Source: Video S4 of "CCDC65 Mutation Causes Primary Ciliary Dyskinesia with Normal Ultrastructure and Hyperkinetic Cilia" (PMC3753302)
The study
The authors study a family with one member affected by primary ciliary dyskinesia, an inherited disorder of motile cilia. They test what the candidate gene CCDC65 does by silencing it with shRNA in primary human tracheobronchial epithelial cells (hTEC) from donor lungs, and film the cilia.

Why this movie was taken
It is the control for the silencing experiment. The hTEC received a lentivirus carrying a non-targeted shRNA, were selected with puromycin and differentiated at an air-liquid interface. They were then scraped off the filter as clusters so that cilia could be viewed from the side. Single grey panel, high-speed video on an inverted phase contrast microscope at 37°C; no fluorescent marker is shown. Playback is slowed (Video S3 is the normal-speed non-targeted control); the slowing factor and frame rate for this movie are not stated, and some frames are repeats. No clock or scale bar.

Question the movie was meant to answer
How do the cilia of control-transduced airway cells move, in stroke shape, extent and rhythm, as a reference for CCDC65-silenced cells?

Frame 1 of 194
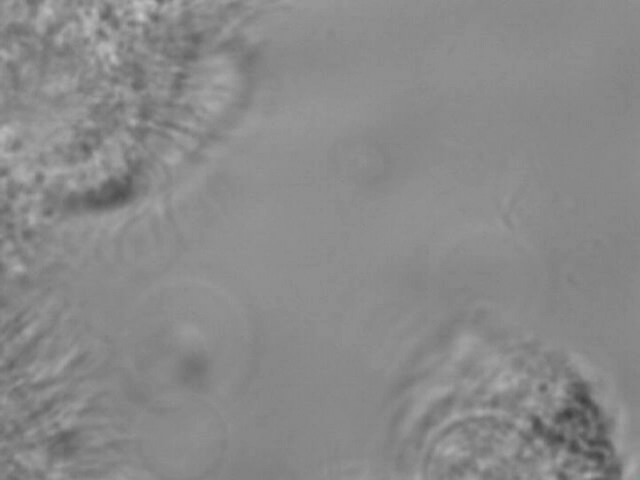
These are clusters of human airway epithelial cells, scraped from an air-liquid interface culture, whose multiciliated cells now expose their apical surfaces side-on to the medium. In airway epithelium generally, each such cell carries a couple of hundred motile cilia, about 6-7 µm long and rooted in basal bodies. Axonemal dyneins burn ATP to slide neighbouring microtubule doublets, and nexin links, radial spokes and the central pair turn that sliding into an ordered bend: a fairly straight, fast effective stroke, then a curled recovery stroke close to the cell. Neighbouring cilia beat slightly out of phase, together sweeping mucus along. Work in algae and ciliates places the CCDC65 counterpart, DRC2, in the core of the nexin-dynein regulatory complex [PMC10504270], so its loss might alter bending more than cilium assembly. These cells received non-targeted shRNA and should keep CCDC65, giving the reference beat.

At this instant, the upper cluster bears a dense fringe of cilia fanning out from its rounded margin, many roughly parallel to their neighbours. More fine, hair-like cilia project from the cells below it. The opposite cluster is edged instead by soft bands that run along its outline rather than projecting from it, so this fringe may be defocused cell edge rather than cilia. The cells of the first two groups have therefore differentiated and built long cilia despite transduction and selection. One frame cannot show whether they beat, or which stroke phase each is in.

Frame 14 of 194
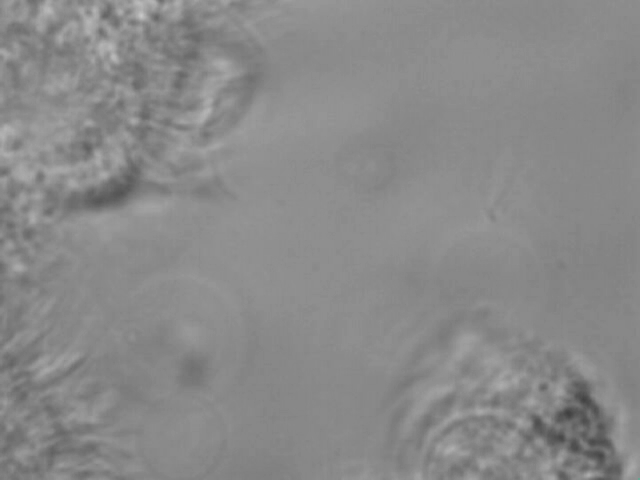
The control cilia are beating: at the lower corner of the upper cluster, a group swings from pointing down and slightly back under the cell to pointing almost straight out into the medium, an arc of at least 90°. They stay long and largely extended, with some tips lagging midway as fluid drag would cause, and their tips end gathered together. This could be an effective stroke, but without the return its identity is uncertain. Their neighbours on the rounded margin keep their proximal parts nearly fixed while their outer parts curl along the margin in the same rotational direction. Cilia side by side thus show different bends at once, consistent with staggered phases.

Such bends probably reflect dynein-driven sliding that is restrained and switched across the axoneme. Cilia on the lower cells also change their angles. The banded fringe of the opposite cluster scarcely moves, but it may not be cilia, so it does not show that ciliary activity differs there. No cycle has closed, so rhythm cannot yet be judged.

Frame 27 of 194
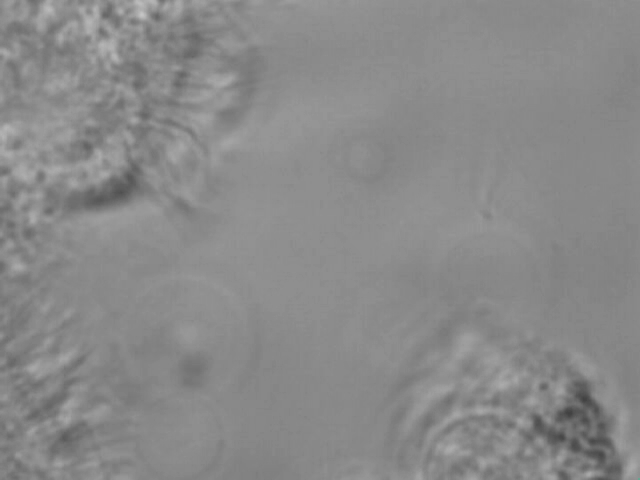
The control cilia reverse their bends, probably entering the return half of the beat. At the lower corner of the upper cluster, the outward-pointing group first curves along the margin, then its tips hook downward. By now one set points obliquely down, while cilia just above arc out of the cell and turn down at their ends. This bent return, unlike the extended outward swing, favours the earlier effective-stroke reading, though overlapping cilia prevent following a single shaft. Meanwhile the cilia on the rounded margin uncurl into a straighter, parallel fan, so neighbouring patches are at different phases.

Such a reversal is thought to require dynein activity to switch between opposite sides of the axoneme, while nexin-dynein links help shape the bend. On the lower cells, cilia flatten, then swing back near their earlier slant, suggesting a repeating beat, but one return cannot establish rhythm. The opposite cluster's fringe remains nearly still.

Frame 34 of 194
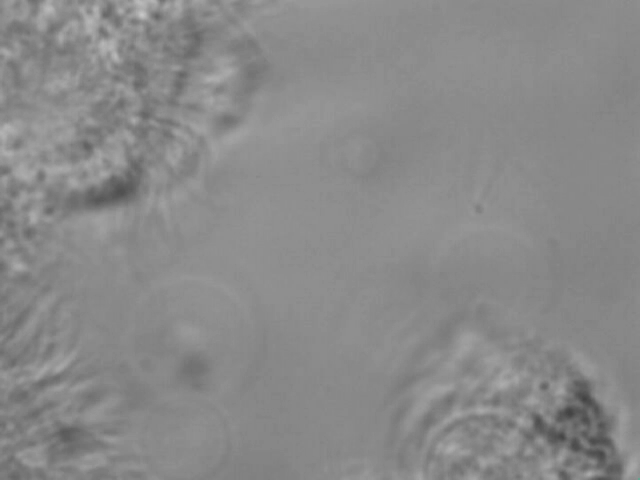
The control cilia at the lower corner of the upper cluster carry their return through its bent phase. The set that pointed obliquely outward and down swings to point almost straight down from the corner, mostly in the first half of the interval, then slows. In the first frame some shafts here reached further, back under the cell, so the cycle has not yet closed. Repeated frames and unknown slowing will in any case prevent conversion to a beat frequency. Cilia just above still arc outward with their tips turned down. Their surface faces a different way, so this posture alone cannot say whether they lead or trail the corner group. In airway cilia generally, phase lags are thought to arise largely from fluid coupling between neighbours.

On the lower cells, cilia first steepen, then the lower ones flatten to point outward while those above stay steep and gently curved. This splay extends the evidence for staggered phases to a second patch. Fan tips on the rounded margin shift only modestly, and the opposite cluster's fringe stays nearly still. Regularity needs further cycles.

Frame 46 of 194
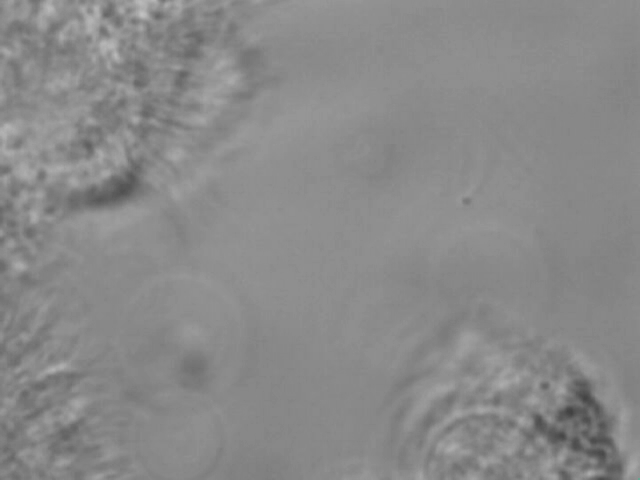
The control cilia at the lower corner of the upper cluster finish their return and start a second outward stroke. Shafts that pointed almost straight down hold briefly, then sweep back under the cell and shorten in view, probably by curling or tilting out of the viewing plane. They then re-emerge quickly, and one curved shaft now points obliquely down and out. A similar stroke start came just under 40 movie frames ago, a first estimate of the cycle length. The slow, folded return and quicker outward swing strengthen the effective-stroke reading. Folding reduces the opposing push on the fluid, and the new swing probably follows another switch in dynein activity.

Cilia just above, earlier hooked downward, straighten into an oblique, nearly parallel fan, so bends also relax and reform along the rounded margin. On the lower cells, steep shafts shorten, then slant outward again. The opposite fringe stays nearly still. A second stroke shows repetition, but not yet regularity.

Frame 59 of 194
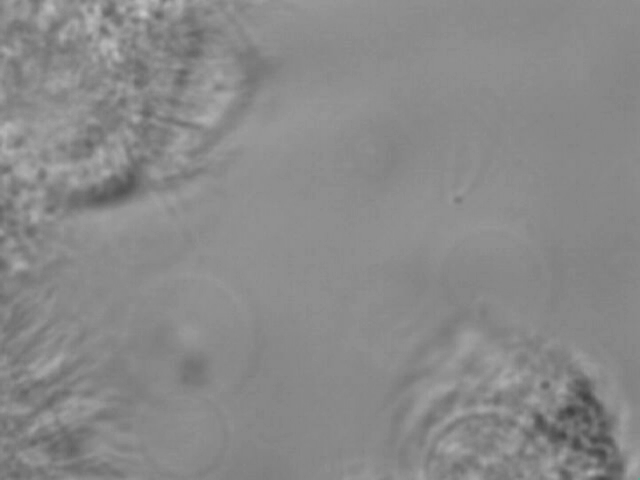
The control cilia at the lower corner of the upper cluster complete a second extended outward swing, giving the first real check on rhythm. Several nearly straight shafts first point obliquely down, then swing to point straight out. They slow as their outer parts tilt and curl up along the margin, as in the first beat. The outward posture recurs just under 40 movie frames after its first appearance, supporting that cycle length, though two strokes are few. Repeating the same path suggests that dynein switching and the links restraining sliding reproduce the bend reliably. A few fainter shafts still point down near the corner, perhaps lagging neighbours.

Cilia on the rounded margin bend over again, their outer parts sweeping along it in the same direction, so adjacent patches share a stroke direction. On the lower cells, steep cilia and flattened ones below them form the splay seen about 25-30 frames ago. This hints at a faster rhythm there, though different cilia may be involved. The opposite fringe stays nearly still.

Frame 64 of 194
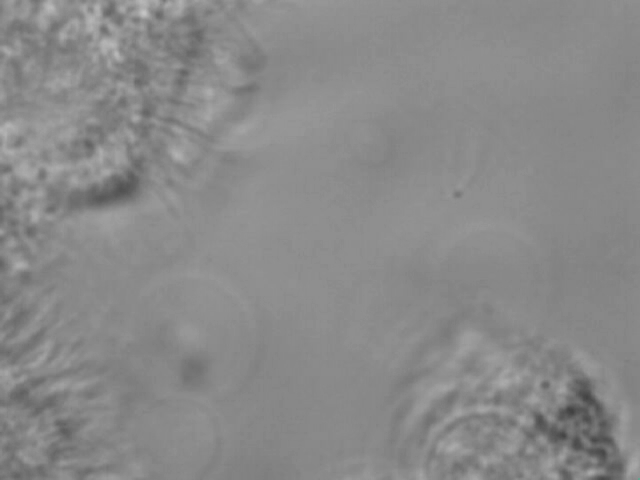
The control cilia on the upper cluster turn from the end of their second outward stroke into another return. At the lower corner, the outer parts that had swept up along the margin fold in and are lost from view. By the end, thin shafts slant obliquely down and outward there, some perhaps the laggards noted before. On the rounded margin, the smooth band of bent tips loosens into separate shafts, some still curved at their ends, so the bend is relaxing. This resembles the early return of the first beat just under 40 movie frames ago, so the return phase now also supports the cycle estimate. Relaxation probably marks dynein activity switching sides of the axoneme again.

On the lower cells, flattening appears to spread from the lowest cilia to those just above, while the next ones stay steep. This suggests a travelling phase lag between neighbours, though overlap prevents tracing its course. The opposite fringe remains nearly still.

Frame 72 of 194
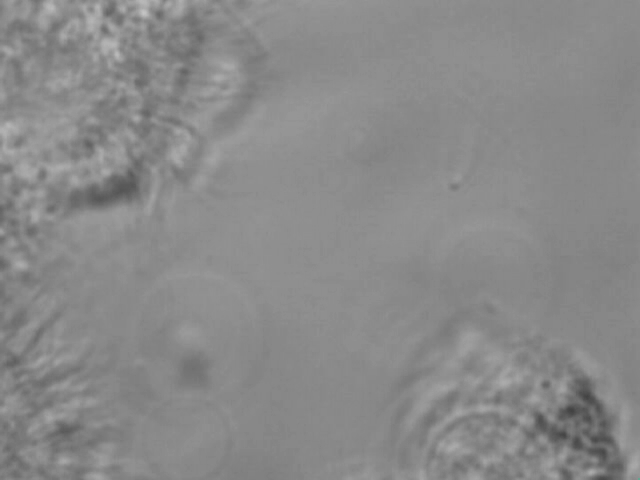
The control cilia at the lower corner of the upper cluster carry their second return through its bent phase. The thin, obliquely pointing shafts give way to a short set pointing almost straight down, while cilia just above arc out of the cell and hook their ends sharply downward. Nearly this arrangement appeared in the first return, about 38 movie frames ago. It therefore supports a cycle near 40 and shows that recovery shape, as well as outward swing, repeats. Restrained dynein-driven sliding probably produces the sharp hook, which keeps the returning cilia close to the cell and reduces backward drag on the fluid.

On the rounded margin, the separate tips draw into a smooth rim over nearly parallel shafts, suggesting locally aligned phases. On the lower cells, middle cilia steepen, then flatten again as shafts cross above them. This weakens the simple travelling lag I suggested: overlapping cilia in different phases could explain it equally well. The opposite fringe remains nearly still.

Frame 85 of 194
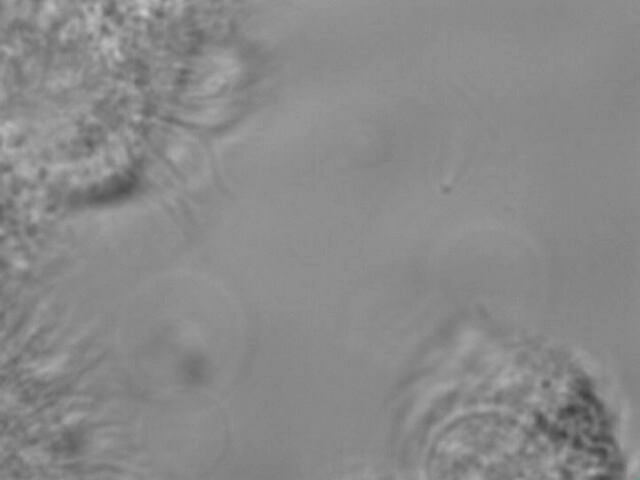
The control cilia at the lower corner of the upper cluster finish their second return and begin a third outward stroke. Curved shafts pointing down sweep back under the cell and fade from view near the corner, then several long, nearly straight shafts emerge quickly, pointing obliquely down and out. The second stroke began from much the same posture about 39 movie frames ago, so stroke onset now also fits a cycle near 40. Recovery again takes longer than re-emergence, probably because dynein switching first builds a folded bend, then extends the shaft for the push.

Cilia just above lose their hooks, form an oblique fan and swing outward, some already curving up along the margin while the corner group is still emerging. They therefore seem to lead here, although the curved surface also rotates each cell's beat axis.

On the lower cells, middle cilia steepen and then slant outward again. The opposite fringe remains nearly still.

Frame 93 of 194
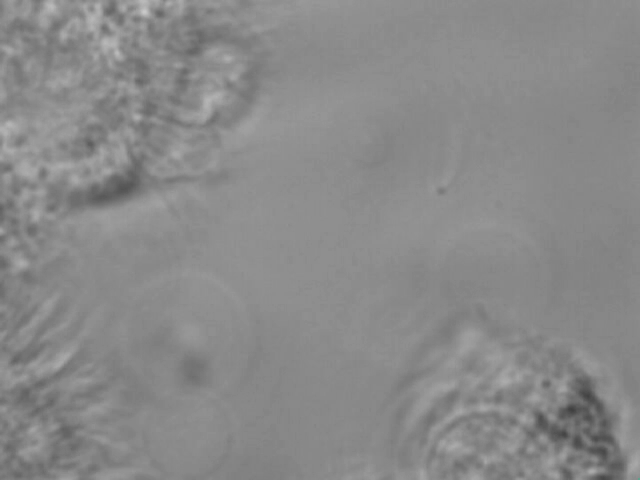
The control cilia at the lower corner of the upper cluster carry out the main sweep of their third effective stroke. Long shafts that pointed obliquely down and out swing up to point almost straight out, mostly in the first half to two-thirds of the interval, then gather into a nearly straight bundle and slow. This outward posture has now appeared three times, just under 40 movie frames apart, so the rhythm looks regular for this group. Staying extended gives the push its reach, probably while dyneins on one side of the axoneme dominate. A few faint shafts again point down near the corner, as in the second stroke, so they may be a consistently lagging or separate subset.

On the rounded margin, cilia curl over further, ending their own swing. On the lower cells, upper cilia steepen while lower ones lie flatter, re-forming the splay seen near frames 34 and 59. Those repeats average about 30 movie frames, so the lower cells probably beat faster than the corner group. The opposite fringe remains nearly still.

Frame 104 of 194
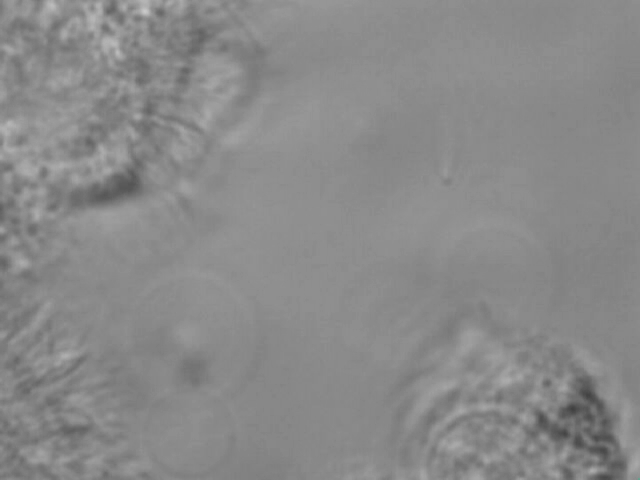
The control cilia at the lower corner of the upper cluster finish their third effective stroke and turn into a third return. The extended bundle tilts a little further, and its outer parts curve up to join the bent cilia on the rounded margin in one smooth rim. Past the middle of the interval the bundle loosens and its outer parts fold in. One shaft then arcs out of the cell with its end turned down, while thin shafts below it slant down and outward. The second return looked much like this about 40 movie frames ago, so the stroke-to-return turn also keeps the rhythm. The end-of-stroke pause probably reflects elastic and nexin-link resistance building until the opposing dyneins take over.

The faint downward shafts were present before the bundle folded, and sharpen as it folds, so laggards and returning cilia now overlap there. On the rounded margin the bend relaxes into separate shafts. On the lower cells, middle cilia flatten while upper ones stay steep, an arrangement closest to the one about 30 frames earlier, not 40, which again fits a faster beat there. The opposite fringe remains nearly still.

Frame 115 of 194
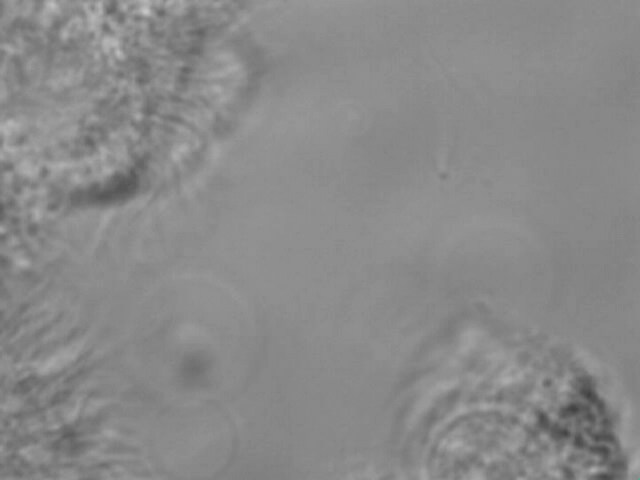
The control cilia at the lower corner of the upper cluster carry their third return through its bent phase and on beneath the cell. Thin shafts slanting down and outward give way early to a short set pointing almost straight down, which then lengthens in view and swings past vertical, so curved shafts now point back under the cell. The downward, hooked arrangement follows its counterpart in the second return by just under 40 movie frames, so recovery timing and shape now repeat across three beats. The slanting shafts now move with the returning group, although some were already visible while the bundle was extended and overlap hides the handover.

Cilia just above lose their sharp hook and straighten into a closely spaced fan while the corner group is still sweeping back, again suggesting that they lead. Their unbending probably marks dynein activity preparing the next push. On the rounded margin, tips draw back into a smooth rim. On the lower cells, middle cilia become a parallel, oblique set as lower ones flatten, then curve. The opposite fringe remains nearly still.

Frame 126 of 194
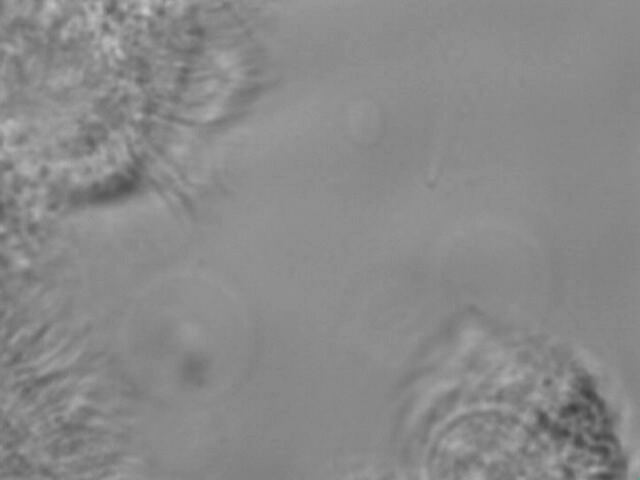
The control cilia at the lower corner of the upper cluster end their third return and launch a fourth effective stroke. The shafts curved back beneath the cell fade from view early in the interval, then long, gently curved ones appear pointing mostly downward and swing quickly to point obliquely down and out. The third stroke began from nearly this posture just under 40 movie frames ago, so stroke onset now repeats across successive beats and the rhythm still holds for this group.

Cilia just above are already ahead: they extend straight out while the corner group is emerging, then curve upward at their ends. This supports the lead I inferred, a staggered order probably maintained by fluid coupling as each axoneme switches its active dyneins. On the rounded margin, the smooth rim breaks into distinct outward tips that begin to bend along it. On the lower cells, middle cilia steepen and then slant outward again, but their arrangement differs from the one at the last corner onset and better matches that about 29 frames ago. The opposite fringe remains nearly still.

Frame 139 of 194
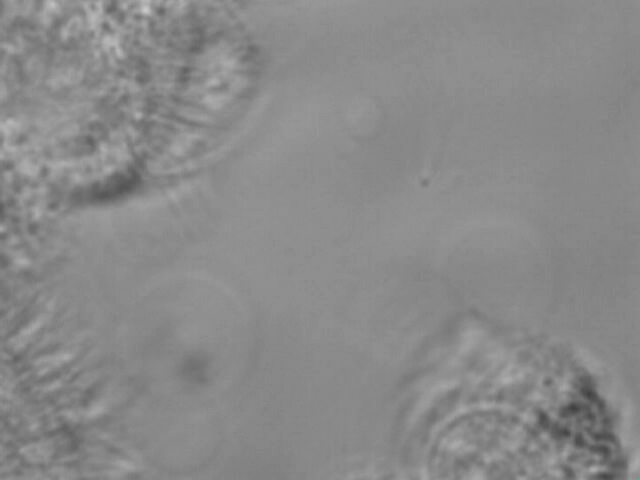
The control cilia at the lower corner of the upper cluster complete their fourth effective stroke and reach the bend at its end. Long shafts pointing obliquely down and out swing to almost straight out in about the first half of the interval. They then tilt slightly upward more slowly, and their outer parts curve along the margin into one smooth rim. The outward posture recurs about 40 movie frames after the third, so both path and timing hold over four strokes. The slowing probably reflects elastic and nexin-link resistance to further dynein-driven sliding.

Faint shafts slant down below the bundle while it is still extended, as in the two previous strokes. They cannot be its returning members; a separate subset that stops short or keeps a different phase is likelier.

On the rounded margin, distinct tips curl over and merge into the rim. On the lower cells, steep upper and flatter lower cilia splay apart again, but only loosely like earlier splays, so this frame adds little to the faster rhythm inferred there. The opposite fringe remains nearly still.

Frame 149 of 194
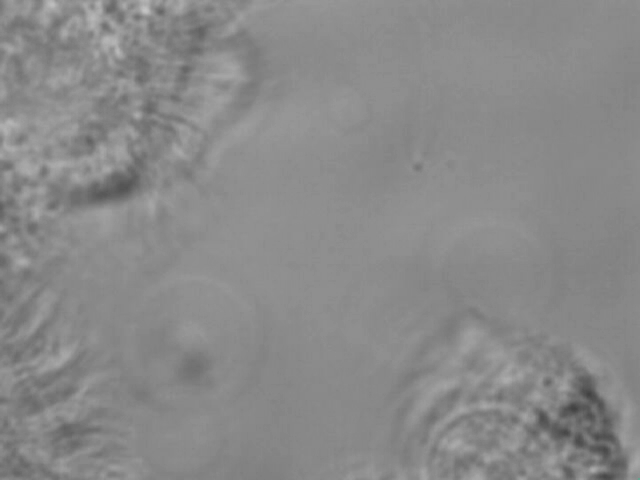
The control cilia at the lower corner of the upper cluster enter their fourth return. The outward bundle breaks up early in the interval, leaving separate shafts slanting down and outward; these give way to a short set pointing almost straight down. Cilia just above turn their ends sharply downward. This folded posture follows its counterpart in the third return by just under 40 movie frames, so recovery keeps its rhythm over four beats, probably because dynein switching and nexin-link restraint rebuild the same bend each time. On the rounded margin, the curled cilia relax into a nearly parallel fan under a smooth rim.

On the lower cells, middle cilia go from flatter to a parallel oblique set and then steepen, while a long, flattened lower shaft is replaced by curved ones. A small particle in the medium, which has been creeping toward the upper cluster, moves in the sense of the outward stroke during this return. It did so in the last two returns, and slipped back around the last stroke onset, so its path carries the beat rhythm. Oscillating ciliary flow would do this better than passive drift, though it reaches the particle out of step with the corner's sweep. The opposite fringe remains nearly still.

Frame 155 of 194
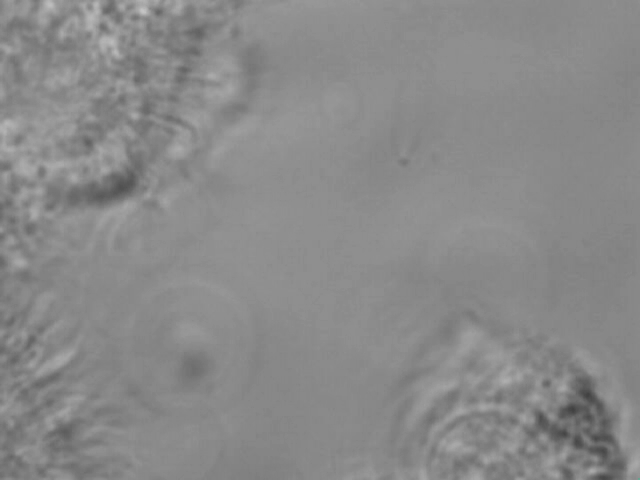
The control cilia at the lower corner of the upper cluster carry their fourth return past vertical and beneath the cell. The short set pointing straight down first lengthens in view, then by the end becomes several separate, curved shafts bending back under the cell. The third return reached this posture just under 40 movie frames earlier, so the late recovery also keeps the rhythm. The curvature probably comes from dynein-driven sliding restrained along the axoneme as the cilia reset for the next push.

Cilia just above still arc out with their ends turned down, though less tightly grouped, while the smooth rim on the rounded margin becomes patchier. On the lower cells, middle cilia hold a parallel, oblique slant as the flattened lower shafts give way to more oblique ones.

The particle moves mainly toward the upper cluster here, faster than before. Both clusters lurch slightly the same way together, so a disturbance of the whole preparation probably adds to its motion, on top of ciliary flow. The opposite fringe remains nearly still.

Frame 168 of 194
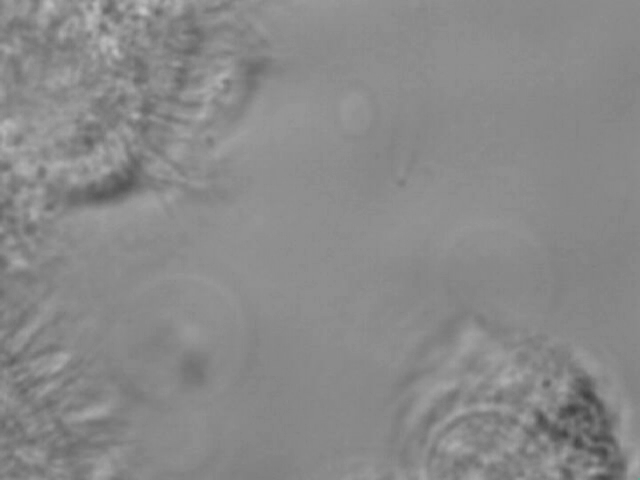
The control cilia at the lower corner of the upper cluster end their fourth return and launch a fifth effective stroke. Curved shafts beneath the cell fade from view early, then nearly straight ones emerge pointing obliquely down and out and swing most of the way outward. This onset follows the fourth by just under 40 movie frames, so rhythm and path hold for this group. Dyneins on one side of the axoneme probably now drive the extended push. A faint shaft again slants down below the bundle, consistent with an out-of-phase subset.

Cilia just above unhook and fan out while the corner group is still emerging, again leading it. On the rounded margin, the smooth rim breaks into outward tips about 40 frames after it last did. On the lower cells, middle and lower cilia flatten while upper ones stay steep, repeating their arrangement of about 29 frames ago. The opposite fringe remains nearly still.

The particle now moves opposite to the corner cilia's sweep, by roughly a quarter of a cilium's length. It did the same around the previous stroke onset, so this looks like a fluid oscillation locked to the beat, perhaps a recirculating flow beside the cluster.

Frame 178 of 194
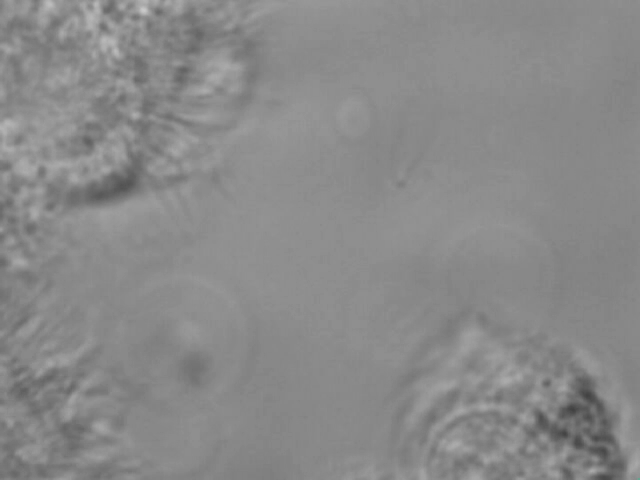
The control cilia at the lower corner of the upper cluster complete their fifth effective stroke and slow into its terminal bend. Their long shafts reach almost straight out within the first few frames, then tilt only slightly further while their outer parts curve toward the rounded margin. This end posture follows the fourth by about 40 movie frames, so stroke path, extent and rhythm repeat over five beats. The slowing again fits rising resistance to dynein-driven sliding.

Several thin shafts slant down below the still-extended bundle, as they did at this stage of the fourth stroke. That supports a separate subset keeping a fairly constant phase offset. On the rounded margin, distinct tips curl over and merge into a smooth rim.

On the lower cells, flattened lower shafts give way to steeper, curved ones earlier relative to the corner's beat than last time, as expected if these cells beat faster and slip ahead in phase. The opposite fringe remains nearly still. The particle barely moves, because it is at the turning point of its oscillation, just as at the end of the last stroke.

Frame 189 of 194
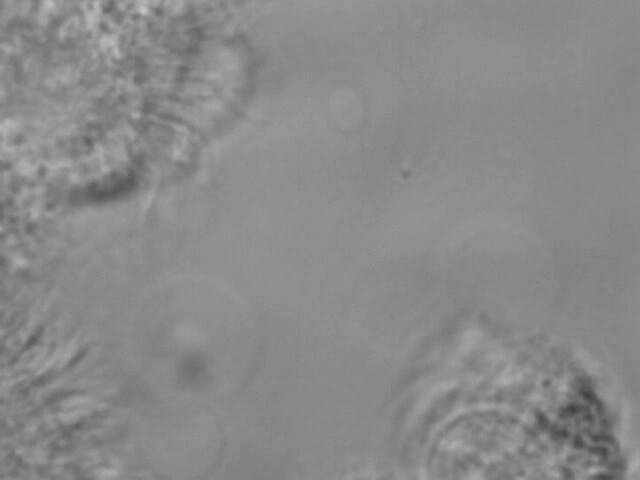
The control cilia at the lower corner of the upper cluster leave the end of their fifth effective stroke and enter a fifth return. The outward bundle loosens and folds within the first few frames, leaving a spread of shafts slanting down and outward. These swing on to become a short set pointing almost straight down, while cilia just above arc out and hook their ends sharply downward. The fourth return reached this posture about 40 movie frames earlier, so recovery shape and timing persist, probably because dynein switching and nexin-link restraint keep rebuilding the same bend.

The thin shafts seen below the extended bundle merge into this sweep. They were already slanting as the fifth stroke swung out, so they are not just early returners; they may be cilia that stop short of the full outward swing and then return with the rest.

On the rounded margin, curled cilia relax into a parallel fan under a smooth rim. On the lower cells, middle cilia steepen into an oblique set, then settle slightly. The particle again moves in the sense of the outward stroke during this return, keeping its beat-locked oscillation. The opposite fringe remains nearly still.

